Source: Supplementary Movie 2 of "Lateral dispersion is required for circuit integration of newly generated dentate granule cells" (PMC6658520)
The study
The authors label new granule cells in the hippocampal dentate gyrus of adult mice with a retrovirus, film them in the living brain and in slice culture, and study their early behaviour in the neurogenic zone (subgranular zone) and their later development.

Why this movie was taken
It is part of the basic description of the labelled cells in vivo. A retrovirus carrying GFP (shown in grey; bright means GFP signal) marks cells born around the time of injection. A lens was implanted above the granule cell layer 2 days after injection, and after recovery the cells were filmed through a miniature head-mounted microscope in freely moving mice, about 5 days after injection. The mice appear to be unmanipulated controls (C57BL/6), though the caption does not state genotype. Single panel, one focal plane; each image is a projection of five frames taken every 10 min. The printed clock runs from 00:00:00 to 11:00:00 (read as hours:minutes:seconds). Scale bar 50 µm.

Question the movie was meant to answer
Do labelled cells change position over these hours, in what manner, and is there any relation between the behaviour of neighbouring cells?

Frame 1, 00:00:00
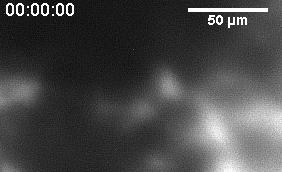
Newborn neurons are sitting in the adult dentate gyrus, where neural stem cells in the subgranular zone produce progenitors that become granule cells. The retrovirus integrates only when a cell divides, so GFP marks progenitors cycling around injection and their daughters; at about 5 days these are probably a mix of late progenitors, neuroblasts and very immature neurons. In other work, cells about a week old have round somata and short processes (PMC5335612), and GABA first acts on them tonically, through extrasynaptic receptors (PMC7084234). They later move a short way into the granule cell layer. Unlabelled mature granule cells, glia and vessels fill the dark spaces.

The labelled cells are now unevenly spread, as expected from local clones or patchy infection. One compact, slightly elongated soma stands apart, with a dimmer cell about 20–25 µm away and a still fainter body roughly 25 µm beyond that, while brighter cells crowd together on the other side, merging into a band. Dimmer cells may express less GFP or lie deeper, since one-photon imaging blurs depth. Fine processes cannot be resolved, so polarity is only hinted at by soma elongation. The test is whether somata shift individually, in steps or steadily, and whether neighbours move together, which must be separated from whole-tissue drift.

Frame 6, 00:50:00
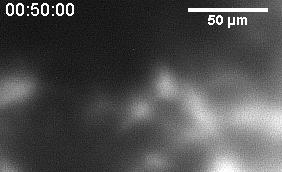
One newborn cell at the edge of the crowded group is now moving and changing shape, probably by cytoskeletal remodelling typical of an immature migrating neuron. Its bright soma first becomes more compact, then its peak shifts about 9 µm toward the isolated soma in the first 30 min. By 40 to 50 min its GFP has spread into a dimmer band roughly 25 µm long, reaching close to that soma.

The isolated cell and its dimmer neighbour shift only a few micrometres, so whole-tissue drift cannot explain this; the mover acts individually. In other migrating neuroblasts, a leading process extends and actomyosin and microtubules then pull the nucleus forward. The sequence would fit this, but the nucleus is not visible. A second overlapping cell, or movement out of focus, could also produce the long, dim shape.

The mover's approach raises the possibility of contact or attraction, but blur prevents telling whether membranes touch, and the isolated cell shows no clear response yet.

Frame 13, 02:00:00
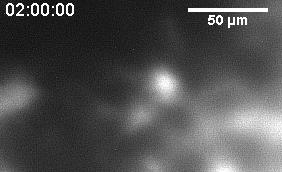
The moving newborn neuron closes the gap and settles against, or over, the isolated cell. It stays stretched along its path until about 01:00, roughly 30 µm long, then gathers into a compact soma by 01:10. That soma advances about 9 µm to touch the isolated cell's outline by 01:20, and by 01:30 the two are one broad bright body, which tightens by 02:00. Elongation followed by a rapid soma advance supports the saltatory migration suggested earlier, with actomyosin probably helping to drive soma and nucleus forward, as in other migrating neurons (PMC7490296). At about 50 µm/h, this is fast but plausible for a migrating neuroblast.

The isolated cell stays put while the other travels, so the approach is one-sided. The merged body carries close to the sum of the two cells' GFP, which fits two overlapping cells better than loss of one; fusion is unlikely, and direct contact remains unproven because they may lie at different depths. The pair stays together through 02:00, suggesting arrest at a neighbour, perhaps through adhesion, a shared scaffold or chance. Faint, thin extensions now near the pair may be processes, but their owner is unclear.

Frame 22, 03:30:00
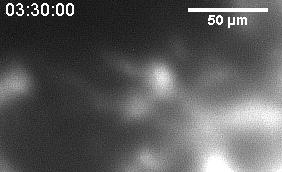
The paired newborn cells have paused, while a process from one of them becomes clearer on the side away from the crowded group. It is faint at 02:00, distinct from about 02:20, and by 03:30 tapers roughly 30 µm from the soma. This could be a leading process probing ahead of another soma advance, with microtubules extending behind a growth cone, or an early neurite. Overlap still hides whether the arriving or the resident cell owns it.

A second, even longer and fainter process runs roughly parallel, from the dimmer neighbour's side through the place of the faint body seen at the start, so either of those cells could own it. Such alignment suggests a shared guide, perhaps a vessel or the plane of the layer, neither of which is labelled.

The soma pair makes no clear independent advance. Its shift of about 4–5 µm, mainly at 03:30, is shared by the other cells, so it is largely tissue or image movement. A focus change could also explain its modest dimming and make processes easier to see, so true outgrowth remains unproven.

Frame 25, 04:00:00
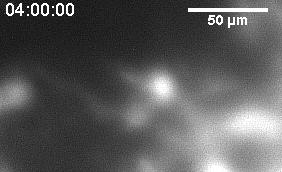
The newborn neurons are holding their positions relative to one another while the paired cells change shape. Their combined soma, drawn out at 03:30, becomes rounder and brighter by 04:00. This could reflect cytoplasm gathering during a pause, or the two somata aligning more closely along the optical axis. It travels about 6 µm, but the dimmer neighbour, the distant cell and the crowded group travel a similar distance in the same direction, so this is tissue or lens movement, not migration.

The process facing away from the crowd looks shorter, with about 20 µm now visible against 30 µm before. Its tip may be retracting, as exploratory processes do in other immature neurons, but the tip could also have left the focal plane. The dimmer neighbour's longer process remains traceable, so not all processes are fading together.

A faint strand also links the pair's opposite side toward the crowd, along the mover's earlier route. It may be a trailing process, though blur from other cells could mimic it.

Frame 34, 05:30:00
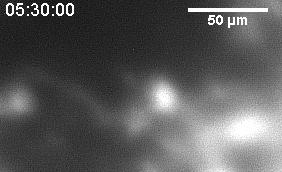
The paired newborn cells are still paused, with only a hint of a slow reversal. Most of the pair's roughly 6 µm displacement is shared by other cells and partly jitters back and forth, but its brightest point gradually shifts about 3 µm relative to the dimmer neighbour, toward the crowd. This could be a small backward soma movement, or GFP redistributing between two overlapping cells; it is far slower than the earlier approach.

The pair's process facing away from the crowd weakens from about 04:50 to 05:10 and points slightly more steeply away, but remains faintly traceable at 05:30. The longer process beside the dimmer neighbour keeps its strength, so partial, selective retraction is possible, although the tip could have left focus.

In the crowd, a bright cell shortens mainly by 04:40, its far end drawing in. From about 05:00 GFP also begins to rise at the place the earlier mover had left, which may be another labelled cell arriving there or coming into focus. The distant cell looks rounder by 05:30. These newborn cells therefore keep remodelling their shape without travelling far, and nothing shows coordination between them.

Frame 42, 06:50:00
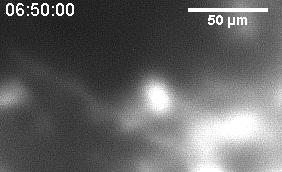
The paired newborn neurons remain stationary relative to their neighbours while GFP builds up inside the crowd. The pair's roughly 5 µm displacement is largely matched by the dimmer neighbour and the crowd, so it is tissue or lens movement, and the slow reversal suggested earlier does not continue. The pair brightens slightly by 06:40 to 06:50 along with the background, which argues for a focus or illumination change over new GFP synthesis.

The crowd changes more: a second bright body forms within a few micrometres of where the first mover started, and it gains more than the pair while the distant cell dims. General illumination cannot explain that difference; another labelled cell may be moving into the vacated place, or one already there may be rising into focus.

The pair's short process is no longer traceable from 05:40, whereas the long one beside the dimmer neighbour persists for about 80 µm, with its far part straighter from about 06:00. Selective retraction by one cell, while microtubules and adhesion stabilise the other process, would fit; a tilt of the focal plane could also explain both.

The distant cell lengthens again by 06:40 to 06:50, after rounding earlier, so its shape probably fluctuates without clear migration. The pair's prolonged pause beside a neighbour fits stop-and-go movement, but adhesion or signalling between them remains a guess.

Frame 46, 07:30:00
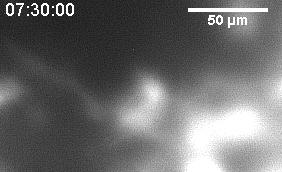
The long pause at the paired newborn neurons ends as their shared soma breaks up, probably because one of the two overlapping cells is moving off toward the dimmer neighbour. From about 07:00 the pair's GFP peak dims and narrows. From 07:10 the neighbour's site broadens and brightens, and by 07:30 a curved, GFP-filled bridge joins the two sites, about 20 µm apart. The crowd stays bright, so this is not a general loss of light, and the few micrometres of shared drift cannot explain it.

A soma stretching along its path resembles the first phase of the earlier approach, fitting renewed stop-and-go migration. The dimmer remaining soma supports the idea that two cells had overlapped. Whether the original mover or the resident is leaving cannot be told.

Alternatively, the neighbour itself may be extending toward the pair or rising into focus while the pair sinks. The neighbour's long process persists largely unchanged.

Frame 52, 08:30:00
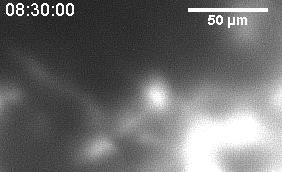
A newborn neuron is migrating away from the former pair, past the dimmer neighbour's site, in the same stop-and-go manner as the earlier approach. From 07:40 to 07:50 a compact body sits at the neighbour's site while a faint process points ahead of it, probably a leading process. By 08:00 the body stretches along that line, and by 08:20 GFP gathers into a small soma about 18 µm farther along. Allowing for drift, it advances about 6 µm more in the next 10 min, ending roughly 25 µm from its 07:30 position. Neighbouring cells shift only a few micrometres. This sequence fits leading-process extension followed by actomyosin-driven soma translocation.

The cell left behind becomes a single, rounder, well-defined soma, supporting separation of two overlapping cells. At 07:50 it briefly shows a short process facing away from the crowd, on much the same side as the pair's earlier one, so that process may have belonged to the cell that stays. A dim strand along the route may be a trailing process, the uncovered neighbour, or both. The long process stays in place, so its owner is probably not the traveller, though an exchange of positions between overlapping cells remains possible. Any contact was therefore temporary, and its role in starting or stopping movement is unproven.

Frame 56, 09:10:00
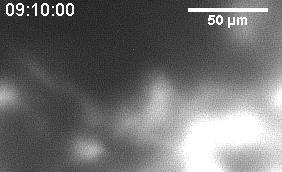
The neuron left behind after the separation is now changing from a compact, resting soma to an elongated one, perhaps starting a move of its own. It stays compact until 09:00, with small shifts mostly shared by its surroundings. By 09:10 its GFP is dimmer and drawn out over about 25–30 µm, its lower end reaching toward the crowd and blending into a hazy arm toward the dimmer neighbour's site. The crowd stays bright and the distant cell brightens, so this is not a general light loss. In the earlier moves stretching preceded soma advance, but one image cannot establish direction, and defocus or motion within the projection could contribute.

The cell that departed has slowed: its soma becomes rounder by 09:00 and, allowing for drift, creeps only about 4 µm over these 40 minutes. A faint swelling is visible from about 08:50 at the base of the long process, near the faint body seen at the start, which hints at a resident cell there. The second cell's change follows the first departure by more than an hour and a half, so following or a shared cue remains only a guess.

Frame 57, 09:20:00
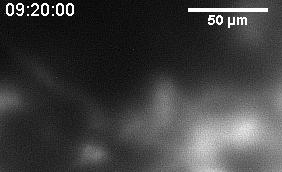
The neuron left behind keeps its stretched shape but has not yet moved its soma. It is still drawn out over about 25–30 µm, with the hazy arm toward the dimmer neighbour's site still attached, so the elongation at 09:10 was not a single-image artefact. Its roughly 3 µm displacement is shared by the departed cell, the distant cell and the long process, so it is tissue or lens movement. This would fit a cell extending before its soma advances, but a deeper, overlapping cell could supply the arm.

The departed cell remains compact and gains no distance relative to its neighbours, consistent with a renewed pause.

All the cells and the background dim together by one common scaling, so the change is in illumination, exposure or display and not in GFP or focus. With the glare reduced, the crowd resolves into at least two bright centres about 25 µm apart, probably separate somata or small clusters. One lies where the first mover began, at the place where GFP built up earlier.

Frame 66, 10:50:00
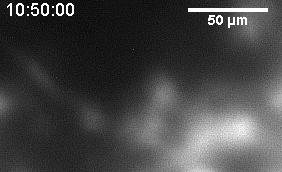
The departed newborn neuron ends its pause and makes another fast move, leaving the field. Its soma creeps about 3 µm by 09:40, covers and flattens over a further 7 µm by 09:50, then jumps at least 13 µm to the field's border by 10:00; a dwindling remnant stays at the edge until about 10:30. Neighbours shift only a few micrometres, so this is again individual, stop-and-go migration.

The neuron left behind does not follow. Its upper soma stays nearly in place and becomes compact, and by 10:30 a dim gap separates it from a broader body about 20–23 µm away. That body lies some 12 µm nearer the crowd than the dimmer neighbour did. The stretched shape may have been an aborted extension, two overlapping cells, or a second cell drawing away from the same place.

At 09:50 a faint bridge joins the hazy arm to the long process, and by 10:00 the faint swelling at that process's base sharpens into a small soma-like body with about twice its earlier contrast, and persists. It brightens without shifting, which favours a resident cell rounding up or coming into focus over a soma arriving along the process, and makes it the likely owner of that process. The bridge leaves open that some cytoplasm or a neighbouring cell reached it.

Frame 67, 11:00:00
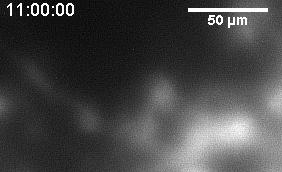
The newborn neurons make no resolvable moves in the last 10 minutes. The soma left behind, the crowd and the small soma with its long process shift only about 2 µm, mostly in the same direction, so this is tissue or lens movement. The broader body's brightest part wanders within it as it dims, without a clear displacement of the whole. The small soma stays at the base of the process, making an actively advancing cell less likely in this interval, though a pause would look the same. The slight dimming is within the range of focus changes.

Over 11 hours, the clearest movements were made by individual cells, with long pauses broken by soma jumps of roughly 10 µm in 10 minutes, while neighbours largely stayed put. This fits saltatory migration, probably driven by actomyosin and microtubules. One cell stopped beside another, and hours later one of the two left: this resembles a leapfrog exchange if the resident was the leaver, but overlap hides that. No collective movement or following is evident, and signalling between neighbours remains untested here.

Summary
Newborn granule-lineage neurons, GFP-marked at a division around injection, change position one by one in adult dentate gyrus. From 00:00 to 00:50 one cell left a crowded group and stretched toward an isolated soma, then gathered and advanced about 9 µm to its edge by 01:20, merging optically with it by 01:30. The pair paused for over five hours, during which a short process appeared (clear from 02:20, weaker by 05:10, lost by 05:40). From 05:00 to 07:30 GFP built up again in the crowd where the mover had started. From 07:10 one cell separated from the pair, stretched and regathered, moving past the dimmer neighbour's site, about 55 µm from its former partner by 09:10. It crept, then jumped at least 13 µm by 10:00, leaving only a remnant at the field's edge. Most other cells reshaped but stayed put. Stretching followed by soma advance fits saltatory migration (PMC7490296), probably driven by actomyosin and microtubules, neither of which is labelled. Shared shifts of a few micrometres were tissue or lens movement.

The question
Partly answered. Labelled cells change position, in rapid steps separated by pauses: compare 00:00, 00:50 and 01:30 for the approach, 07:10, 07:50, 08:30 and 09:10 for the departure, and 09:40 to 10:00 for the exit. Neighbours do not share these moves, so drift cannot explain them. The movement is mainly in the imaged plane, but depth is unresolved. As for neighbours, one cell arrived and stopped (01:30), and after a long association (03:30, 06:50) one of the two left (07:30). As GFP fell at the pair's site it rose nearby, with their sum almost unchanged, which supports a cell moving between them. This order would fit a leapfrog-like exchange if the newcomer stayed and the resident left. Overlap hides whether membranes touched and which cell left, and one encounter cannot show that a neighbour starts or stops movement.

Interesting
1. The process seen on the pair from 02:20 may have belonged to the cell that stayed. A short process on much the same side is visible on the remaining soma at 07:50, while the traveller shows a separate process about 60° away, along its own path, from 07:40. The traveller may have grown a new leading process just before moving, without reorienting the old one. Confidence is low to moderate, because focus and overlap are uncertain. Two-photon stacks with centrosome and membrane labels would test it.

2. One long process keeps its course from 03:30 to 11:00 while somata nearby move. A faint body is already near its base at 00:00, a swelling shows there by 08:50, and at 10:00 it brightens in place, which favours a resident cell over one arriving then. This cell may be more mature, or anchored to a vessel or glial fibre. Confidence is moderate for persistence, low for cause. Vessel and glial labels with later maturation markers would test it.

3. The pair's pause lasted over five hours, while the traveller's later pause lasted about one. Adhesion or local signals could prolong it or trigger its end. The crowd place left by the first mover also regained GFP, which may mean cells reuse positions or a shared path, or only a change of focus. Confidence is low, from one event each. Two-colour labelling of many encounters, then blocking adhesion, gap junctions or GABA signalling, would test it.

